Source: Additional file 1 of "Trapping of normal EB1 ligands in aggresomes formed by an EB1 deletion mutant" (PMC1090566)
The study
The authors express a shortened form of EB1, a protein of microtubule tips, in COS-7 cells. The mutant (EB1-ΔN2-GFP) lacks the N-terminal 100 amino acids, does not bind microtubules directly, but keeps the region that binds APC and p150glued. In earlier work on fixed cells it formed aggregates near the nucleus; here they are studied further by live imaging, immunostaining and blotting.

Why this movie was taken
It is part of the basic description of the mutant protein in living cells, with no drug treatment described. The only signal is GFP fluorescence, which reports EB1-ΔN2-GFP. The frames appear in inverted greyscale, so darker means brighter fluorescence. Single panel, close view of one perinuclear aggregate, widefield microscope, 63X oil lens, 37°C, 14–18 h after transfection. One frame every 5 s, 60 frames, so about 5 min. No clock, scale bar or labels are visible in the frames supplied.

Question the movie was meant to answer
How is the fluorescent protein arranged in the aggregate, and what, if anything, happens to the aggregate's shape, parts and position over a few minutes?

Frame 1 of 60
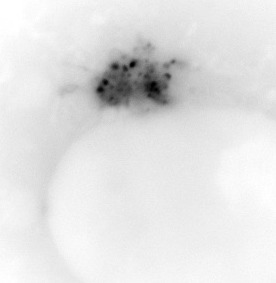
EB1-ΔN2-GFP has gathered in a cluster against one side of the nucleus, while a weaker pool stays spread through the cytoplasm. The large pale area below the cluster is most likely the nucleus, which holds little of the protein.

Full-length EB1 grips growing microtubule ends with its N-terminal domain and recruits partners such as APC and p150glued, a dynactin subunit, through its C-terminal region. The mutant has lost the first function and kept the second, so it could sequester these partners or be carried by them. Dynein–dynactin normally moves cargo toward the microtubule minus ends, often near the nucleus, which could explain this location, although no microtubule or centrosome marker is present to test that.

The aggregate is not one uniform mass. Compact, intensely fluorescent foci, several along its outer margin, sit in a weaker matrix, and two dense lobes are separated by a dimmer zone. Fainter processes and small spots extend into the cytoplasm on both sides and away from the nucleus. They could be protein-coated membrane tubules or vesicles, protein along filaments, or small clumps joining or leaving.

One frame cannot show motion. The following minutes will test whether this is an inert protein deposit or an assembly whose parts move, reshape and exchange.

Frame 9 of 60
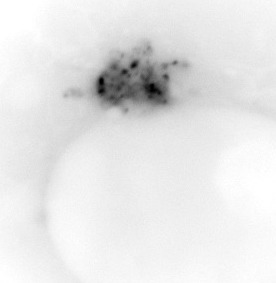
The aggregate holds its place beside the nucleus while its parts shift within about 40 s, so it already looks less like a rigid deposit. On the margin opposite the denser lobe, two EB1-ΔN2-GFP foci come no closer together; the pair turns until it lies along the margin as a nearly continuous bar. They may be docked units swinging together, and widefield resolution cannot show whether they are joined. A neighbouring focus fades, through loss of protein or a move out of focus, while the largest dense lobe barely changes.

The edge is livelier. The faint lateral process changes from a loop to a patch with a spot at its outer end, which then edges back toward the aggregate. On the nuclear side, a thin strand appears briefly, and later a small spot sits there. Farther along the nuclear edge, a faint blurred patch moves away from the aggregate for about 25 s and then comes most of the way back, as cargo handled by opposing motors might. The bending and extension at the margin would fit flexible membrane tubules or vesicles pulled by motors, though filament-bound protein remains possible. No piece has clearly detached or joined yet.

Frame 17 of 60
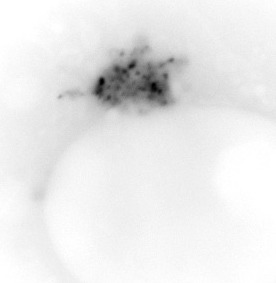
The aggregate stays anchored beside the nucleus while one of its outliers makes a fast run toward it. The blurred EB1-ΔN2-GFP patch along the nuclear edge first slips farther away, then within about 15 s travels back past its starting point, covering roughly half the aggregate's width. So abrupt a reversal, followed by a run that keeps to the nuclear edge, suggests motor-driven transport on a track more than diffusion or drift, although nothing here labels a motor or filament.

The margins keep moving too. The lateral process hesitates: its tip spot draws in slightly and wavers, then jumps outward within about 10 s and eases back, leaving a thinner, straighter strand. A burst led by a tip spot fits a membrane tubule pulled by a motor, or protein riding on a moving filament end. The process on the opposite side also straightens into a short line ending in a spot.

Inside, the paired marginal foci have not rounded into one: one stays compact while its partner weakens and spreads, and the bar tilts. This weakens simple fusion, although focus could contribute. The nuclear-side spot fades from view within about 15 s, absorbed, dispersed or out of focus.

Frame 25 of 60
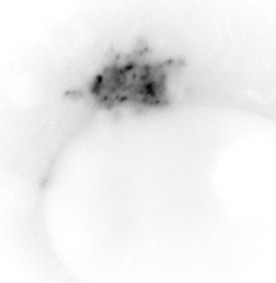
The aggregate keeps its place by the nucleus while it sends out and takes back extensions, so its edge seems to be under changing pulling forces. A faint EB1-ΔN2-GFP strand appears from the nuclear side within 5 s, lengthens over or under the nucleus by about 15 s, then shortens to a stub by 40 s. A motor-pulled membrane tubule that recoils on release would behave this way, as would protein on a bending or shrinking filament; drift out of focus could add to its fading. The lateral process also shortens, its tip drawn inward.

The patch along the nuclear edge now looks like a separate mobile structure: it steps away, then returns and ends nearer the aggregate, with a faint strand ahead of it. This back-and-forth suggests opposing motors, probably including dynein.

On the nuclear-side margin, a new focus emerges by 15 s, strengthens and elongates, through local gathering of protein or movement into focus. The paired foci at the lateral margin now read as one compact head with a dimmer tail, the dip between them almost gone, so contact, overlap in depth and merging can no longer be told apart.

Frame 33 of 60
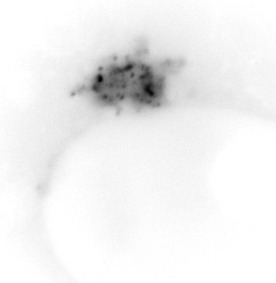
The aggregate remains anchored by the nucleus while EB1-ΔN2-GFP redistributes within it, so staying in place does not mean being rigid. The elongated focus on the nuclear-side margin resolves into two spots within about 20 s, and the matrix beside it thins into a notch. Over the same period the large dense lobe stretches into an oblique bar. At the lateral margin a shallow gap reopens between the paired foci, which weakens complete merging, and a small focus emerges beside them on the side away from the nucleus. Clustered vesicles or tubules sliding past one another would explain this better than one solid clump, although tilting or focus shifts could contribute.

The nuclear-side stub sharpens within 5 s into a short process with a tip spot, then holds its length, as if tethered. The lateral process shortens a little more, then keeps its tip in place while its inner part swings away from the nucleus, so the shaft tilts and a faint link to the aggregate shows. A held tip with a moving base suggests that the aggregate end of the process is being repositioned. The opposite process blurs, perhaps leaving focus.

The patch along the nuclear edge moves away for about 15 s, trailing a strand, then drifts partway back and dims, again fitting bidirectional transport.

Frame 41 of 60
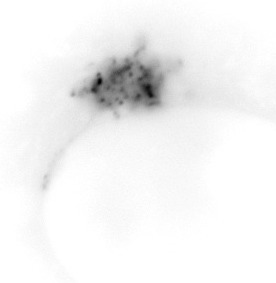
The aggregate keeps its position while one of its apparent outliers now seems tied to it. The patch along the nuclear edge shifts slightly back toward the aggregate and resolves into a short, two-spotted streak. By 40 s a thin EB1-ΔN2-GFP strand runs along the nucleus from near the streak almost to the aggregate margin. I earlier called this patch separate; it may instead be joined by a long tubule, or travel on a filament that leads to the aggregate. Better focus could also have revealed a strand already there.

On the side away from the nucleus, a blurred extension gives way within about 10 s to a thin, beaded strand, while its neighbour fades to a faint tip spot. The lateral process keeps its tip position but broadens near its base, and the nuclear-side stub curls without lengthening, both consistent with tethered tips.

Inside, the small upper focus closes on the paired lateral foci yet stays distinct, which fits clustering better than completed fusion. The outer-margin bar becomes more diffuse.

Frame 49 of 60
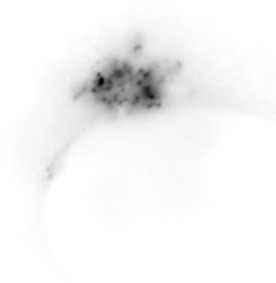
The aggregate stays anchored by the nucleus as its links to the periphery change. On the side away from the nucleus, the beaded EB1-ΔN2-GFP strand loses its visible connection within about 15 s. Its outer part curls, then shortens into a compact piece across a gap, the clearest candidate so far for detachment. A severed tubule would do this, but a thin or out-of-focus link could remain. The nuclear-side stub straightens, then vanishes within 20 s, so any tether there was temporary or slipped out of focus. The lateral process becomes a straight rod and its tip spot weakens, perhaps as its load or tension changes.

The two-spotted streak advances toward the aggregate within about 10 s, then mostly holds. The strand between them first sharpens, while the streak advances and pauses, and only later dims in its middle, keeping a bead there. A strand that persists through the move fits a tubule or a loaded track better than a trail left behind, and the intermittent advance is probably dynein-driven.

Inside, the paired lateral foci keep their spacing while the weaker one fades further, so the pair looks more open without having moved apart. The outer-margin bar contracts into a rounder patch, and a dim cleft opens between it and the neighbouring foci, as expected of loosely clustered, mobile units.

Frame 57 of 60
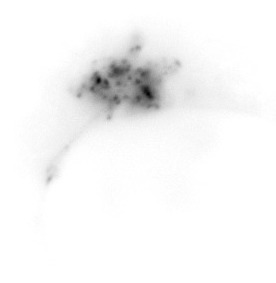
The aggregate keeps its place by the nucleus while it re-forms an extension it had lost. On the nuclear side a blurred EB1-ΔN2-GFP stub gains a sharp tip spot within about 5 s and then holds its length for some 15 s. Regrowth from nearly the same site suggests a persistent attachment or track there, so the earlier disappearance may have been partial withdrawal or loss of focus. The lateral process shortens and regains its tip spot, with a faint side branch, as a flexible tubule might when tension shifts.

The apparently detached piece lengthens into a two-spotted rod but does not move off, which weakens the case for complete severing; an unseen tether could hold it. The nuclear-edge streak stops advancing overall, stepping forward once and then easing back, and it loosens into a small loop of spots. The fainter beaded strand persists on its aggregate side, again favouring a shared tubule or track.

Inside, the outer-margin patch resolves into several foci, fitting a cluster of units. The densest lateral focus weakens slightly, through redistribution, focus or bleaching.

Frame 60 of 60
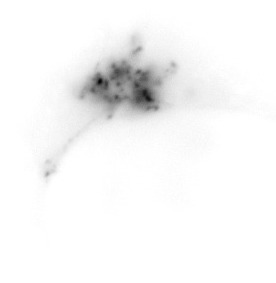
The EB1-ΔN2-GFP aggregate ends the movie where it began, beside the nucleus, still reshaping its edges. The nuclear-edge streak resumes a small inward step within about 10 s and opens into a ring-like group of spots, suggesting a looped tubule or several vesicles travelling together. The strand leading from it becomes traceable almost to the aggregate, strengthening the case for a shared tubule or track.

The process opposite the lateral one draws its tip in within 10 s, then holds. The nuclear-side stub keeps its length while its tip spot weakens. The rod once thought severed only tilts, again fitting a hidden tether. Inside, the densest lobe broadens, and a short marginal bar next to it becomes more distinct.

Over five minutes, stable position combined with mobile foci and changing extensions argues against an inert deposit. A clustered membrane compartment with tubules pulled by motors is probable, but GFP alone cannot establish membrane, motors or filaments, and no full detachment or fusion was confirmed.

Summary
EB1-ΔN2-GFP gathers beside the nucleus in a cluster of foci within a weaker matrix. The mutant cannot bind microtubules directly but keeps the region that binds APC and p150glued. Partner-mediated, dynein-dependent gathering is a plausible cause of the location, but nothing in this movie tests it.

Over about 5 min the cluster stays beside the nucleus while its parts rearrange. Two lateral foci turn as a pair and change in strength but keep their spacing, with no confirmed fusion or separation. The lateral process has an extended tip at 80 s and is much shorter by 295 s. A nuclear-side extension appears, recoils, vanishes at about 220 s and has a sharp tip again by about 265 s. A strand on the side away from the nucleus loses its visible link by about 240 s, but its outer piece stays put. A small structure along the nuclear edge moves back and forth with net approach, including a run of about half the aggregate's width between 65 and 80 s. From about 175 s a beaded strand becomes clear between it and the cluster, and it persists with varying strength. Pulled membrane tubules and clustered vesicles probably explain this best.

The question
The movie answers the question partly. It clearly shows EB1-ΔN2-GFP arranged as compact foci in a weaker matrix, with spot-tipped processes (frame 1). The aggregate changes shape: a nuclear-side notch opens by frame 33, and by frame 60 its foci form looser groups around a paler middle. Its parts move: the lateral process lengthens and shortens (frames 17, 33, 60), and the nuclear-edge structure makes its fastest approach in frames 14 to 17 and further, slower progress to frame 60. The whole keeps its position beside the nucleus, with only a slight shift.

The movie does not show whether the parts are membrane or filament-bound protein, or what moves them. A companion movie from the same study helps: in nocodazole-treated cells the aggregates and the scattered spots keep almost the same pattern for 5 min, so motion of this kind probably depends on microtubules. Full fusion, detachment and molecular exchange remain unproven.

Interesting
1. The nuclear-edge structure approaches with reversals. Its net progress is slow for a freely moving dynein cargo, yet in its fastest step it covers about a third of the aggregate's width in 5 s, although there is no scale bar. Opposing motors or a tether could restrain it between bursts. I am confident of the motion, not the cause. Test with labelled microtubules, faster imaging, and dynein inhibition beside the nocodazole control.

2. Extensions return near the same site, and the strand from the nuclear-edge structure persists along one path. This could mean persistent tracks or stable tubules, with moderate confidence because focus changes can hide thin strands. Test with confocal stacks, membrane and microtubule markers, and correlative electron microscopy.

3. The diffuse cytoplasmic signal fades more than the aggregate's main foci. The excess of the foci over the cytoplasm, relative to that of the cytoplasm over the nucleus, rises by about half by frame 46, which a simple change of brightness offset or linear scaling would not produce. The aggregate could be retaining protein or drawing on the soluble pool, but confidence is modest, because non-linear display, focus and uneven bleaching could contribute. Test with raw intensities, and with FRAP of single foci and of the cytoplasm to measure exchange.

